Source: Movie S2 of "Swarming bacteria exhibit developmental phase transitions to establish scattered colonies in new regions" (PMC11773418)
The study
The authors grow C. ochracea, an anaerobic bacterium that glides using the type 9 secretion system, on agar plates, film the plates for days, and use image velocimetry and simulations to study its collective movement.

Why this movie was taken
It is the second of three example timelapses on Trypticase Soy-yeast extract-hemin plates with 1% agar. The strain is ATCC 27872; no mutant is mentioned for this movie. A 5 µl drop of culture was spotted on the plate, which was kept in a humidified anaerobic box at 37°C and viewed through a stereoscope. It is a single greyscale view with no fluorescent marker; the bacteria are seen by the light pattern they give against the agar. Images were taken every 5 min. The printed clock runs from 24 to 54 hr, and the supplement states the same range. No scale bar is visible and no scale is stated.

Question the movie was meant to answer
How do the bacteria spread over the agar, and how do the shape and movement of the growth change over time?

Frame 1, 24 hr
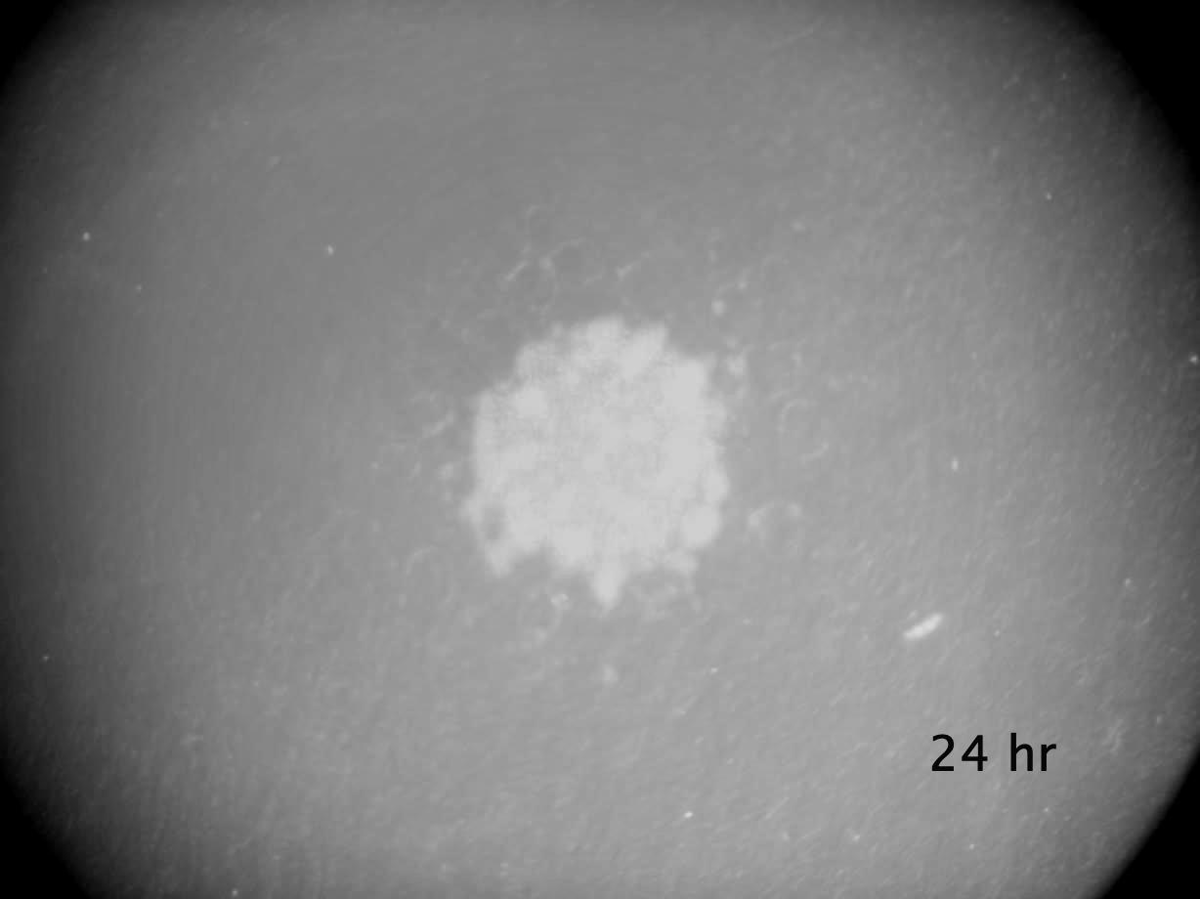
Capnocytophaga ochracea is a slender, rod-shaped oral anaerobe without flagella that crawls over surfaces by gliding. In related gliding Bacteroidota, a motor in the cell envelope, powered by the proton gradient, moves surface adhesins such as SprB along the cell; when the adhesins grip the substrate, the cell is driven forward. The type 9 secretion system exports these adhesins and is closely coupled to the motor. On moist, nutrient-bearing agar, division adds cells while gliding can carry them outward, and neighbouring rods tend to align and move as groups. The movie therefore asks how growth and single-cell motility combine into colony-scale spreading and flow.

At 24 hr the population is still mostly confined to a compact, roughly round mass, probably close to the original drop. Its strong light scattering suggests densely packed, possibly layered cells. The margin is already scalloped, with short lobes and one pointed projection, so expansion is probably uneven, led by local groups of cells. Just beyond it lie faint arcs and partial rings, which may be thin rafts of cells that have left the mass and curve as they glide, although marks in the agar could look similar. One frame cannot show movement; later frames must show whether these structures advance, turn or fill in.

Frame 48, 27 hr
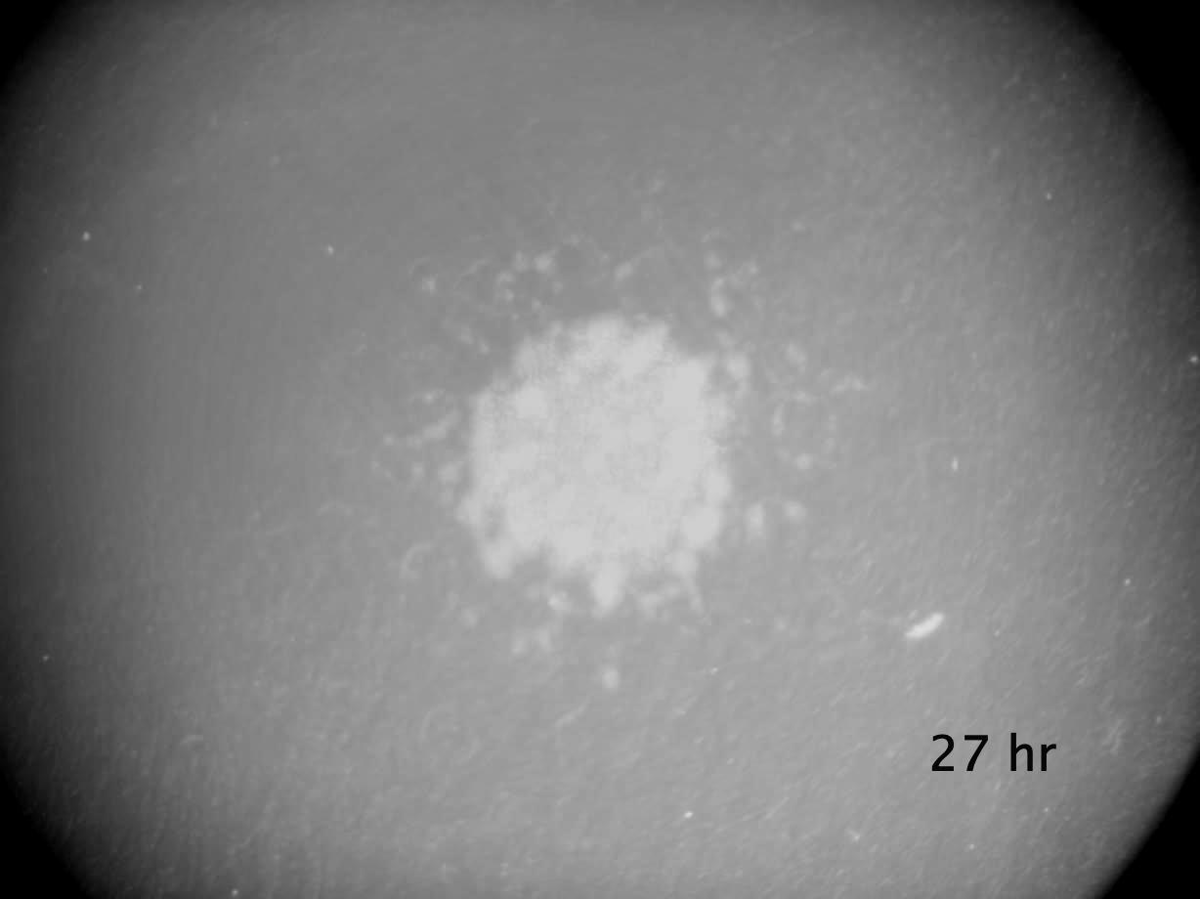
The bacteria are building up in satellite patches around the original mass, while the radius of the mass grows by only about 2%. Faint arcs and broken rings at 24 hr gradually thicken into brighter clumps, largely in place: on one flank a ring keeps its outline as spots along it strengthen, and a nearby arc resolves into two compact clumps. More small patches become visible, giving a loose halo around most of the margin. This steady gain makes bacteria a better explanation than agar marks for most of these structures.

Cells probably glided out earlier as layers too thin to scatter much light, and are now dividing and piling up where they settled; continued arrival of gliding cells could also feed the clumps, since single rods cannot be seen. Nearly all change lies in a belt around the still mass, and its busiest zone shifts from about 1.5 to 2 colony radii from the centre. On one flank a thin arc also lengthens outward ahead of the belt, so some groups are already gliding. The colony therefore spreads as a patchy, outward-moving fringe, while the mass itself hardly expands.

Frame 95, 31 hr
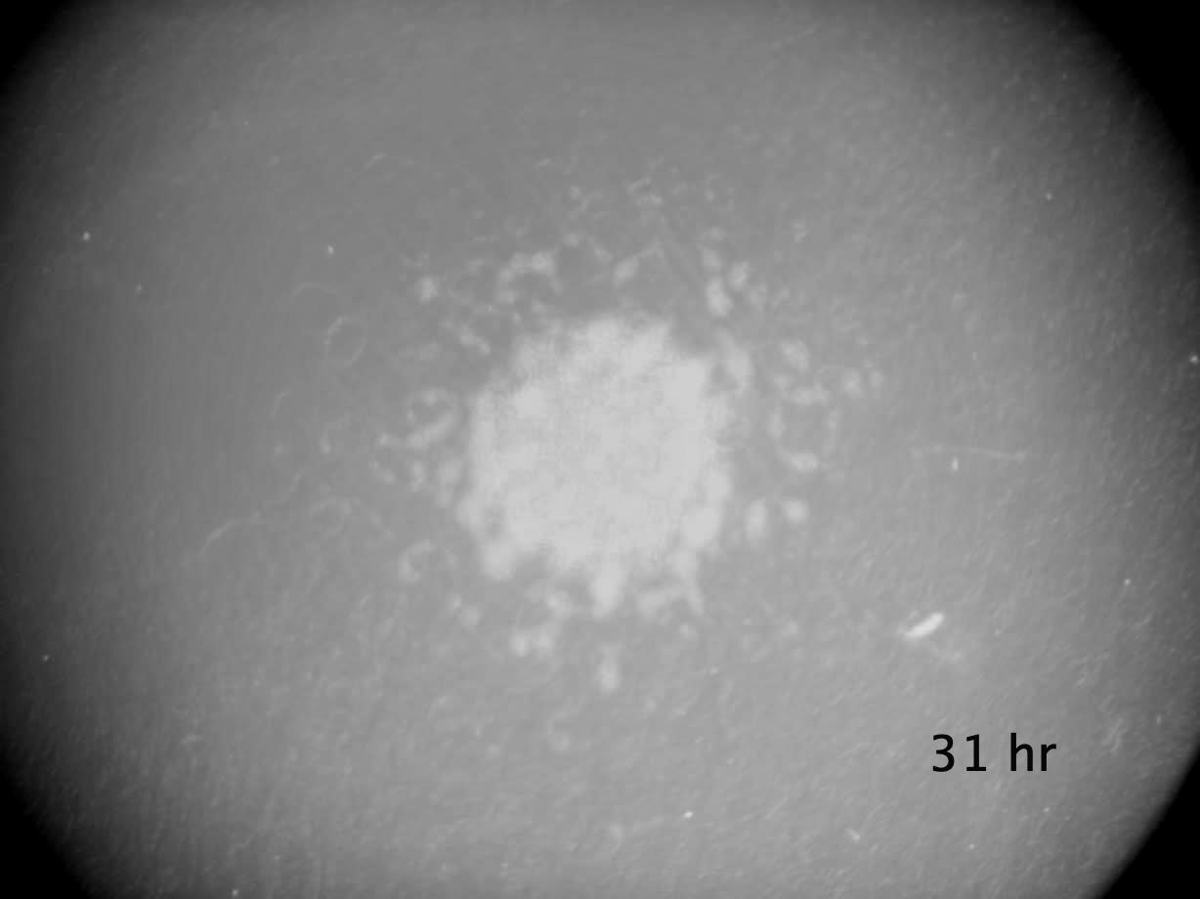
The bacteria now show themselves much farther out than the satellite halo, as thin arcs, loops and a few long filaments, and at least two of these filaments are advancing. A winding strand on one flank moves its outer end from about 2.6 to 3.2 colony radii from the centre, and a nearly straight strand on the opposite flank lengthens outward, its far end becoming visible hours after its inner end. Aligned rods probably glide outward in these thin columns, thinly enough at first to scatter little light; earlier cells becoming dense enough to see could add to the apparent lengthening. A small closed ring also appears on the winding strand's flank.

Nearer the mass, the older patches keep thickening. The beaded ring holds its place while its beads brighten, and spots elsewhere join into a horseshoe. The persistent curves suggest that gliding groups follow circular paths and that growth then fills in the pattern, but no rotation can be seen directly. The central mass hardly changes its outline, so both movement and visible gain are outside it.

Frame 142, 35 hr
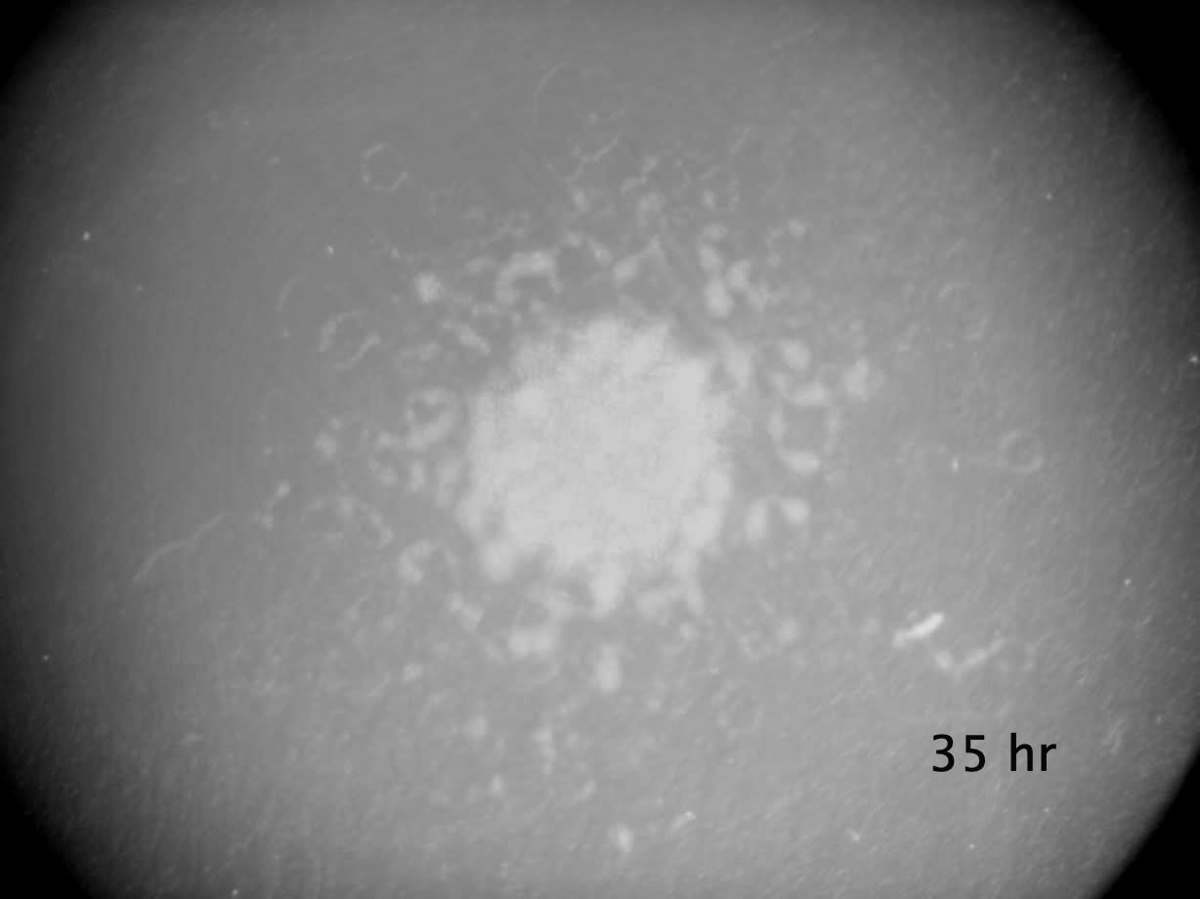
Gliding is visibly reshaping the outlying groups, alongside slow filling in place. The winding strand keeps moving its outer end away from the mass, to about 3.6 colony radii from the centre, while a compact clump forms near its inner end. On the opposite flank, the straight strand coils at its far end and closes a small ring by about 35 hr; its outer part still joins the ring as its inner part breaks up. The coil lies to the left of the strand's outward course, so a column of aligned rods probably turned left and began circling. That would fit other gliding Bacteroidota, which turn left at colony edges or swarm in counterclockwise vortices (PMC9127263).

On the small ring of the winding strand's flank, the brighter stretches creep counterclockwise by about 3° per hour. This is far too slow to be a lap time, so it is probably the density pattern that drifts; the circling of the rods themselves is not resolved. Another small ring appears well beyond the halo, and an angled strand grows outward beside the bright, unchanging streak. Older patches thicken in place, probably by division with some inflow, and the central mass still barely widens.

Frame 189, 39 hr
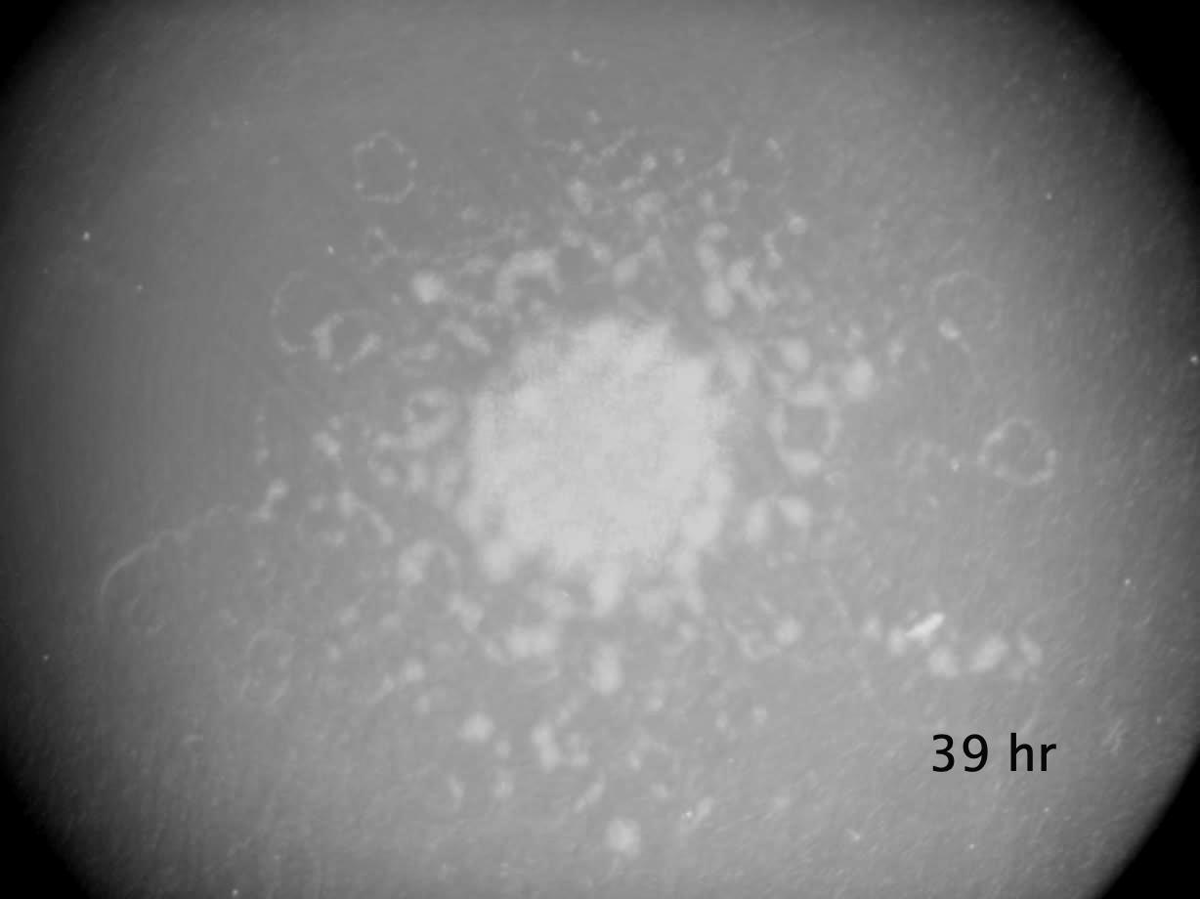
The outer rings are now widening, which fits circling groups spreading outward more than growth in a fixed outline. The ring that formed at the end of the straight strand grows steadily to roughly one and a half times its width, and its rim becomes beaded. Another small ring on the far flank also widens and becomes beaded. Brighter stretches of the first ring creep counterclockwise by roughly 2 to 5° per hour as it widens, while the old beaded ring near the mass shows no such drift and does not change size. A drifting pattern supports circling in one sense, although lopsided growth could contribute and the rods themselves are unseen. Division probably adds rods to each band, pushing it outward, while local pile-ups make the beads; cells leaving tangentially could also widen it.

The winding strand keeps advancing, and its outer end bends left into a broad hook, the same sense as the coil that made the ring. Beside the bright streak, the angled strand thickens into two rounded clumps, with a third appearing late at its outer end. Most change now lies about 2.5 to 3 colony radii from the centre, and the ground nearer the mass has quietened, suggesting that dense groups settle while thin ones stay mobile. The central margin still barely moves.

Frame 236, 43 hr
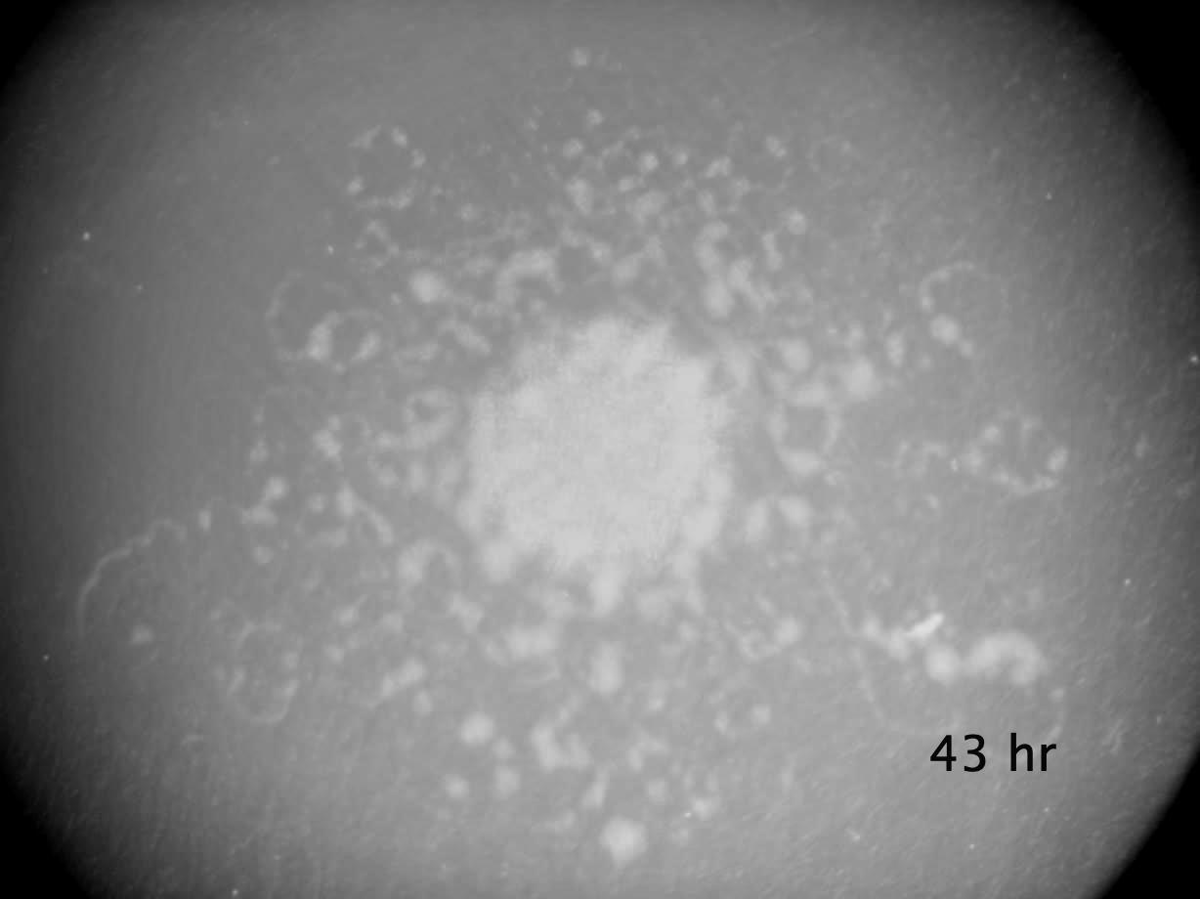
The thin circling bands are now breaking up into settled clumps, which supports the idea that groups lose mobility as they become dense. The ring beyond the straight strand's former position widens by only about another fifth, and its continuous rim gradually gives way to separate, brighter clumps; its counterclockwise creep fades to almost nothing as these clumps fix in place. The small ring on the far flank also breaks into spots. Rods probably jam at local crowding points, where arriving cells and division pile them up while the stretches between thin out; uneven division alone could look similar. Beside the bright streak, the two outer clumps merge into a thick arch, so neighbouring piles can also join as they grow.

Thin groups still spread elsewhere. The winding strand's hook moves farther outward while beads form along its inner part. Another ring sharpens near that strand, and a faint, wide arc emerges in pieces around the arch, probably a thin band of gliding cells. The central margin still hardly moves.

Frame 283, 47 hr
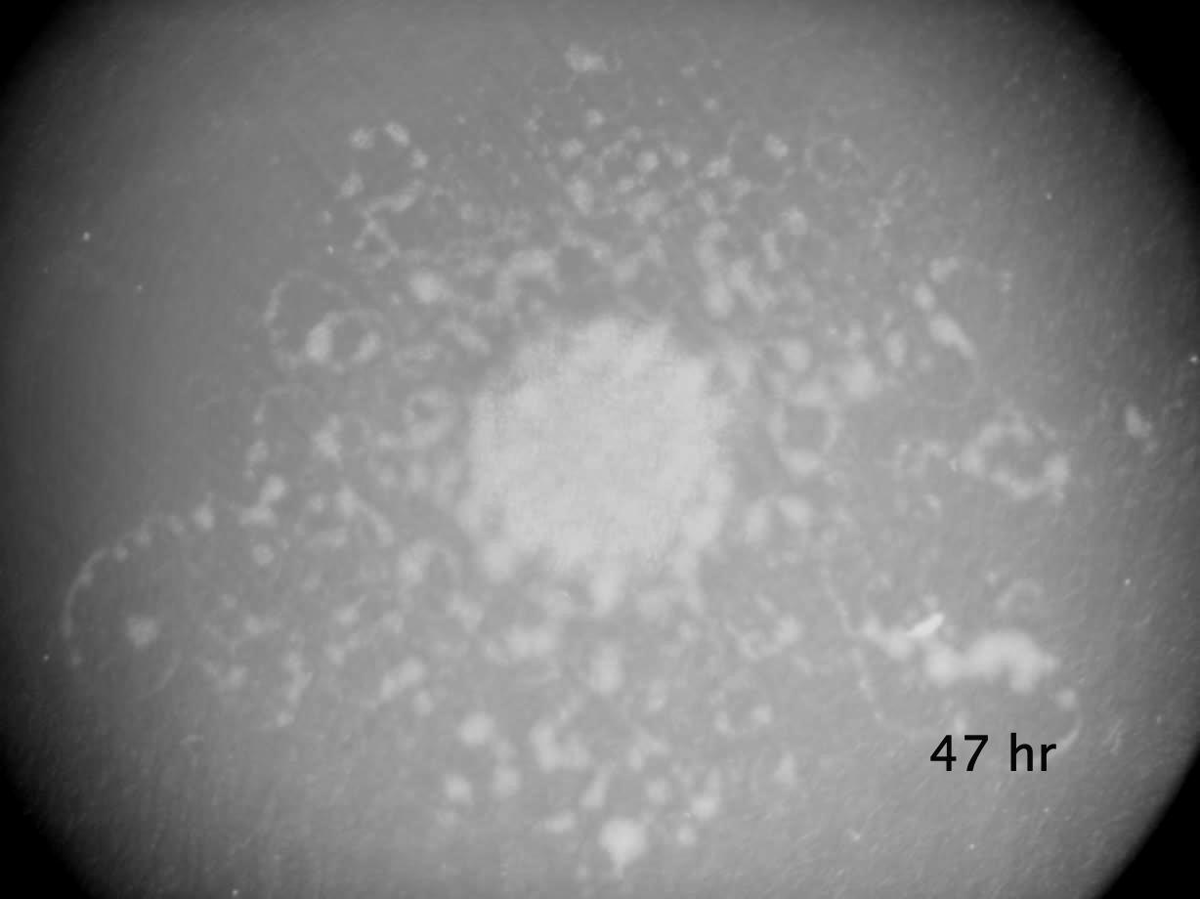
The gliding bands keep cycling from thin, mobile curves to dense, settled piles, now at several sites at once. The long hooked strand bows farther outward and its leading end curls back toward the colony. A faint trace beyond that end suggests a large loop forming around a thickening clump. Rods probably keep following a shared curvature, so the column turns toward circling, although its direction of travel cannot be resolved. Beads strengthen along the curve even as it widens, so local crowding begins before the loop visibly closes.

Next to it, the sharpened ring loses its smooth rim and becomes clumps, while the ring beyond the former straight strand thickens into coarser, partly joined piles. A small ring gradually appears outside the bright arch, and a patch builds up near the outer edge. Thin bands could have escaped from dense piles to seed these sites, or earlier arrivals could have become dense enough to scatter light. The central mass remains almost fixed, so colonization still proceeds through these outposts.

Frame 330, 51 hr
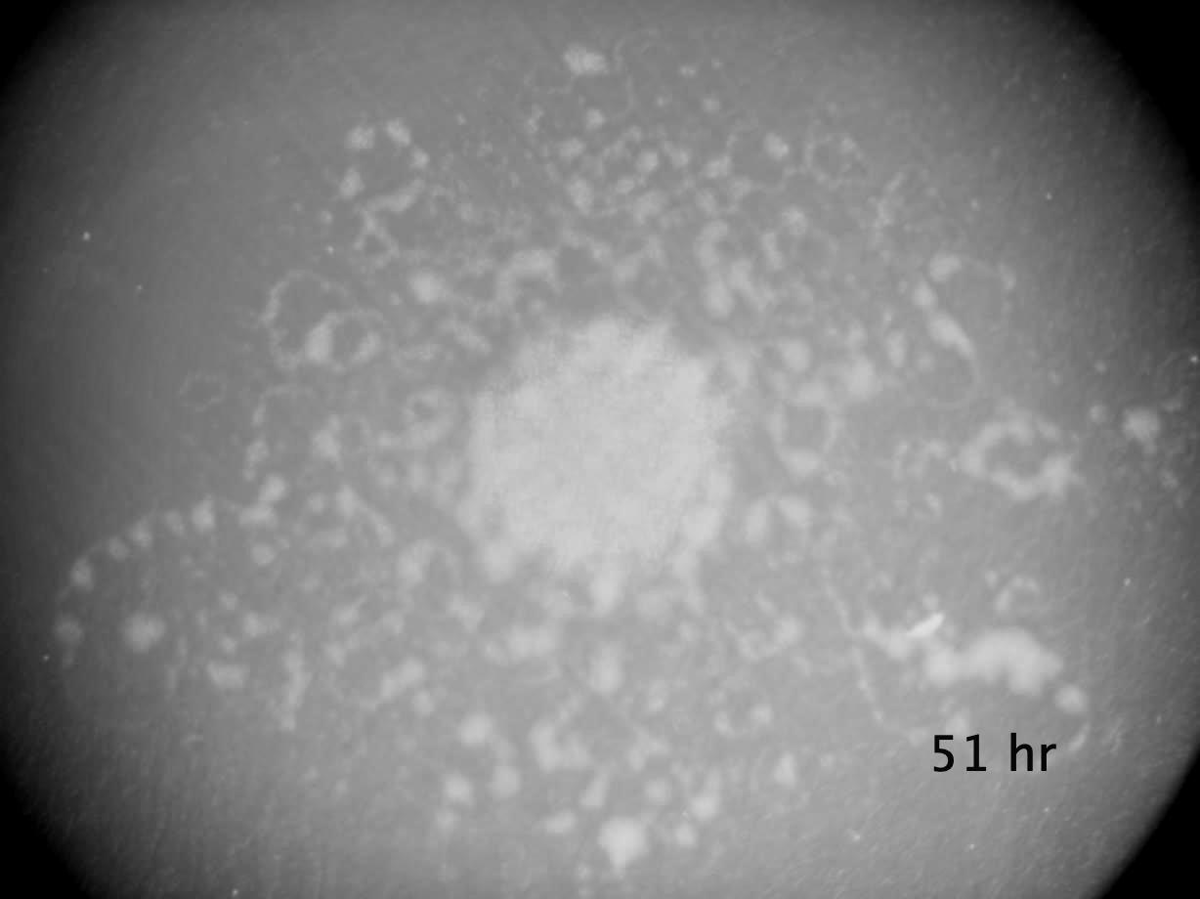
The long hooked band is now condensing from a gliding column into a chain of settled clumps, while its far side stays thin and mobile. Its smooth outer curve breaks stepwise into rounded, fairly evenly spaced piles and its outermost bend hardly advances, so spreading slows as density rises. The spacing suggests that each pile captures rods from the stretch beside it, though local division could contribute. Beyond the piles, the faint trace sharpens on the side facing the colony, and by about 49 to 50 hr a thin arc links it to the band's end, closing most of a large loop around the central clump. This thin arc keeps moving outward, then fades or breaks into short pieces by 51 hr. The column therefore probably did curl round, with its thin stretch gliding on after the dense side had jammed.

Other groups are at earlier stages. The wide arc around the bright arch sharpens on its inner side, and its outer end bulges slightly as the adjacent clump thickens, while the small ring beside the arch turns lumpy. A faint new ring appears beyond the halo near the hooked band, and the patch near the outer edge thickens and gains surrounding spots, probably seeded by thin escaping groups. Change is now largely limited to these outermost sites; the ground between them and the mass is still.

